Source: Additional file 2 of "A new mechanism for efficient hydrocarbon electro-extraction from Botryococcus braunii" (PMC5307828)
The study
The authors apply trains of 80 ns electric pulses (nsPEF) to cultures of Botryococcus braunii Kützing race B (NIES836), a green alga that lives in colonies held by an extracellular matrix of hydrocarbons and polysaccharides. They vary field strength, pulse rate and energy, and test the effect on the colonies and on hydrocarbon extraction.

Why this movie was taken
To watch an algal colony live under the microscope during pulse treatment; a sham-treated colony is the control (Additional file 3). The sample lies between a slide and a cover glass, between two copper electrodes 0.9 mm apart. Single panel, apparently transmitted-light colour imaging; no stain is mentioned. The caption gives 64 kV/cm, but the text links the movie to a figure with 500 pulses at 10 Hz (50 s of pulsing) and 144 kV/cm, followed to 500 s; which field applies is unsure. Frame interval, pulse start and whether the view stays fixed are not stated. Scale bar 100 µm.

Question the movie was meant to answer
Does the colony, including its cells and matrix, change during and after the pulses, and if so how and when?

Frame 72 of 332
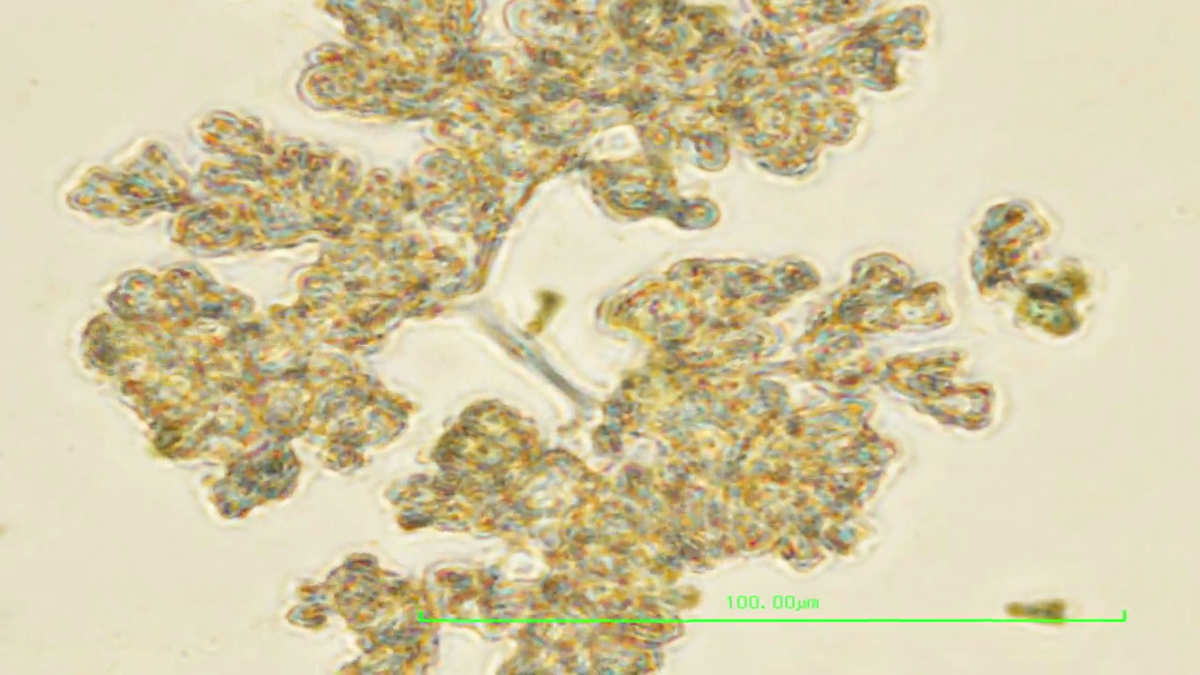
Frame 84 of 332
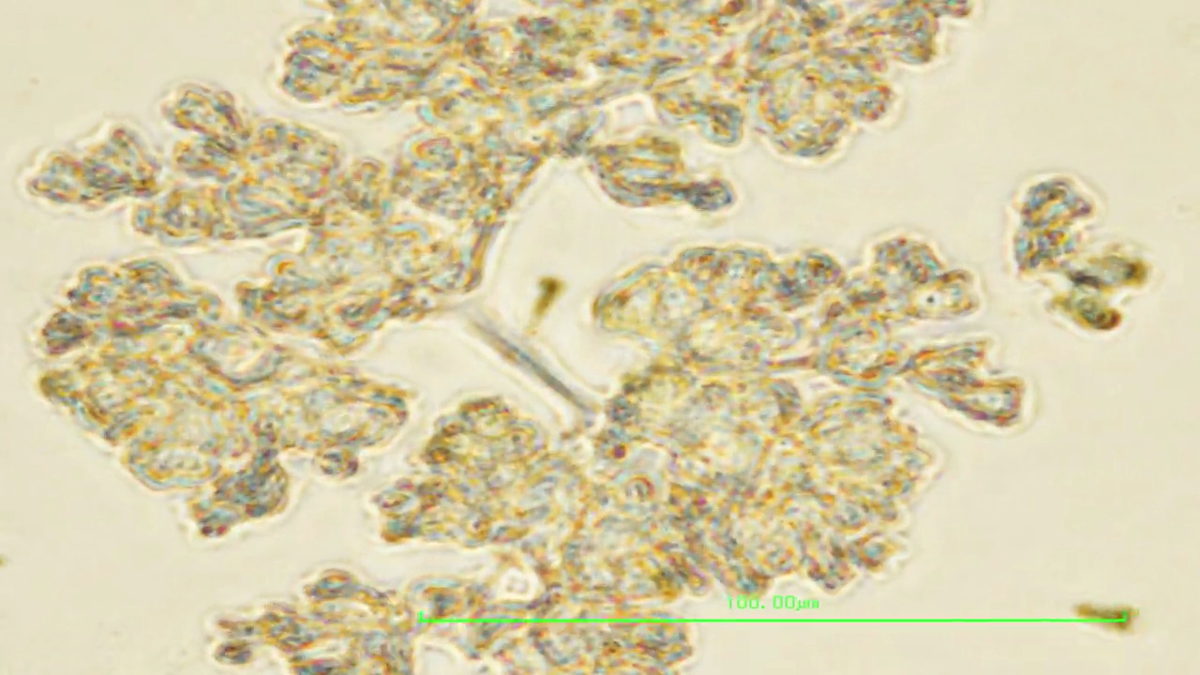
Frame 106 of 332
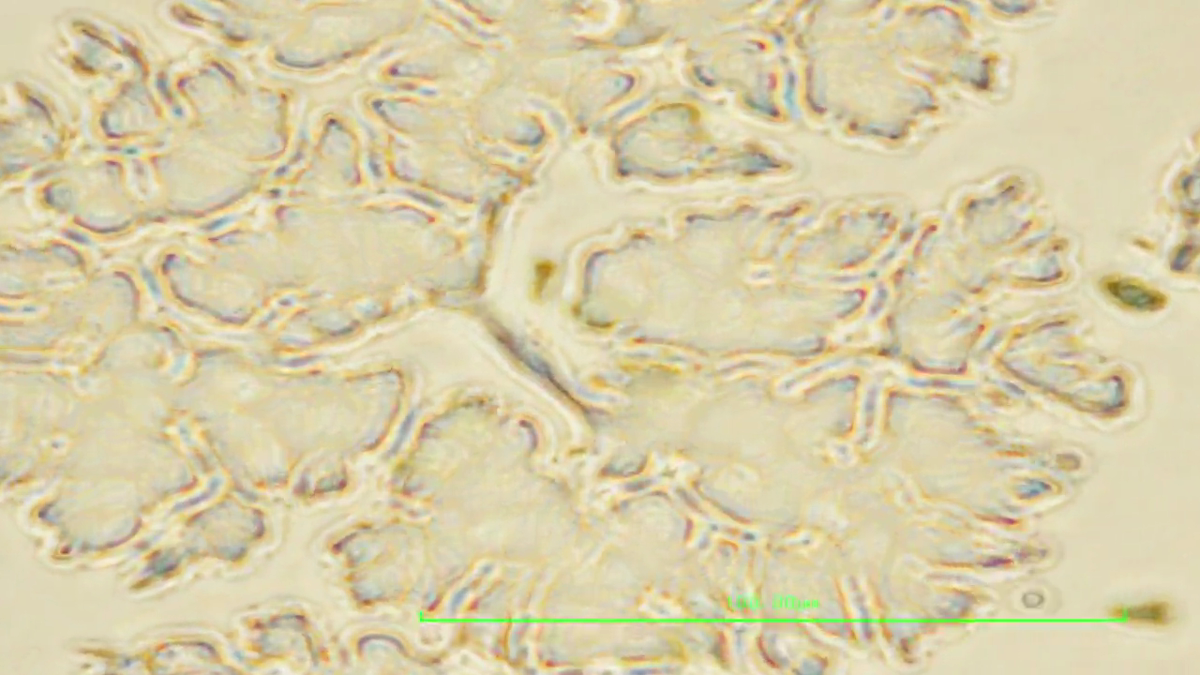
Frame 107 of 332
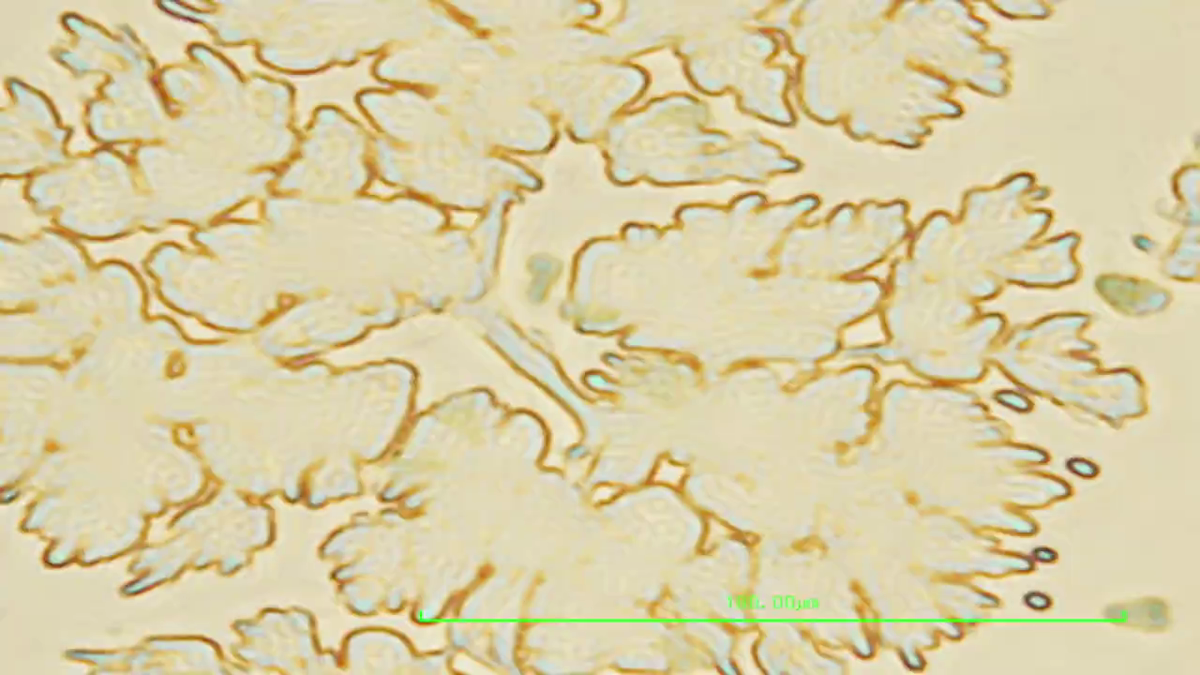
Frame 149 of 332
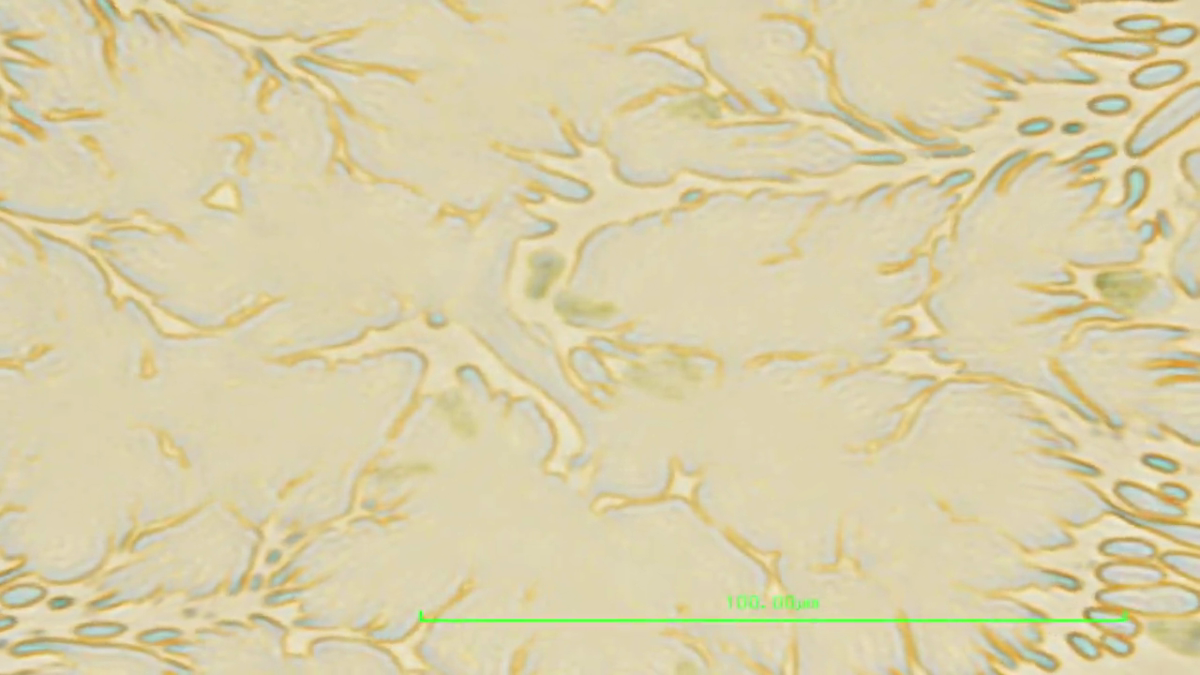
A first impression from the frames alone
Repeated abrupt recoil of the spread film, with clefts reopening within one frame. Seen (frame-by-frame notes; the sheets show narrow clefts at 133 and wider ones at 142): spreading is reversed abruptly at 122, slightly at 128 and again at 135, with re-spreading between. A purely viscous film would stop rather than retract. Inference: elastic rebound of the cross-linked matrix, cover-glass movement or pressure release, an electrical or thermal effect of pulses stopping or starting, or missing time between frames. The sham reportedly shows no equally abrupt steps. It is one of the few candidate differences between treatments.

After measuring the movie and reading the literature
Squashed algal oil film snaps back three times
While one algal colony was being slowly flattened under a cover glass, its spread oily film snapped back three times; a brief release of pressure on the glass is the likeliest cause, but this was not tested directly and one measurement does not fit its simplest form.

The cause of this event cannot be tested directly: nobody recorded the gap under the glass or the handling. My indirect tests disagree in part.

What is seen is solid. In one movie of one colony, an oily algal film spreads steadily, then draws back abruptly in 3 of 331 intervals, at frames 122, 128 and 135, by 2.97, 0.88 and 2.05 % in length. These are not re-inserted frames. They are not zoom or drift: the one flattened cell placed to test this stayed within half a pixel by phase correlation at all three. Sharpness also changes at the events, so focus was altered or the film changed shape.

The context makes handling of the mount the first suspect. The supplement says the colony was pulsed beforehand in a cuvette, photographed every 10 s with refocusing and magnification changes between frames, and that cover-glass pressure pushed out hydrocarbon in both movies. The main text instead ties the movie to Fig. 3, a different colony. Pulses starting or stopping are therefore unlikely to be the cause.

Did the glass lift? If so, detached oil drops should lose projected area. They did in 8 of 11 drop-events, but unevenly: 6 of 6 in the upper right, by 6-18 %, and only 2 of 5 in the lower right, with 0 of 2 at the largest recoil. Outlines are hand-seeded, and an automatic count includes no change. Against lifting, a closed-looking water pocket inside the film grew at 3 of 3 events. In a sealed, rising gap it should shrink. Either water reaches it or the oil does not fill the gap, and then loss of film area alone no longer proves that the gap rose.

I therefore put pressure release with a slight lift at about 60 %, and elastic or surface-tension recoil with little gap change at about 20 %. The two may act together. The mechanism remains inferred.

The sham colony showed 0 contractions in 446 intervals. With one colony per condition this says nothing about treatment.

The source reports the squeezing, not the recoils; Figs 2, 3 and 9 do not show them, and the pictures of Figs S2 and S3 could not be opened. Another paper, PMC3855424, describes lipid exuded under a pressed cover slip. What is left as new is three sudden reversals, probably of mounting. A fixed-height chamber, lifted by a known few per cent, would decide between lift and elastic recoil.

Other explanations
1. Elastic or surface-tension recoil of the film with little gap change, about 20 %. For: growth of the water pocket at 3 of 3 events; drops near the pinned cell at lower right hardly shrink; the film re-spreads. Against: three sudden steps with no internal trigger; 6 of 6 upper-right detached drops shrink. It could also act together with pressure release, which would be its natural trigger.
2. Missing time, or a pause with handling, about 10 %. For: frame timing is stated only, magnification was changed by hand. Against: no replayed frames; a plain time skip would show more spreading, not less.
3. Zoom, stage shift or focus alone, about 5 %. Against: the one testable pinned cell, and clefts reopen and drops change shape. Sharpness does change at the events, so refocusing may have been the touch.
4. Electrical or thermal effect of pulses starting or stopping, about 2 %. Against: the supplement says pulsing was done earlier in a cuvette. The main text ties the movie to Fig. 3 instead, so labelling is inconsistent.
5. A difference in material caused by treatment, about 3 %: not testable, 1 colony against 1.

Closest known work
Nearest opened: PMC5307828 (source), which reports cover-glass squeezing of hydrocarbon from colonies. What is left over is only the three sudden reversals.
PMC3855424 (opened at matching passages): race B colonies pressed under a cover slip exude lipid; no retraction described there.
PMC6117053 (opened at keywords): oil distribution by MRI; nothing on pressing or recoil.
PMC12856891, PMC4667246, PMC5895805 (abstracts only, not opened): capillary bridges under gap change, and stick-slip of drying contact lines; same kind of physics, no algae.
Weiss et al. 2012, cited by the source, was not found in the open collection (an id I guessed returned nothing), so it is unchecked.

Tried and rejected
Frame difference alone mixes focus and motion. Pinned-cell pigment area as a gap gauge: film edges cross the boxes. Automatic drops: false regions, wide intervals. Hand-seeded outlines that failed and were not counted: C at 126, F and D at 133, D at 134-136; R, cut by the burnt-in scale bar and marker limits. Some counted outlines have notches (Q, T; A at 134), and drops at 134-135 were paired by eye. Five literature searches on Botryococcus oil and pressing gave no account of retraction; the search covers titles and abstracts only.

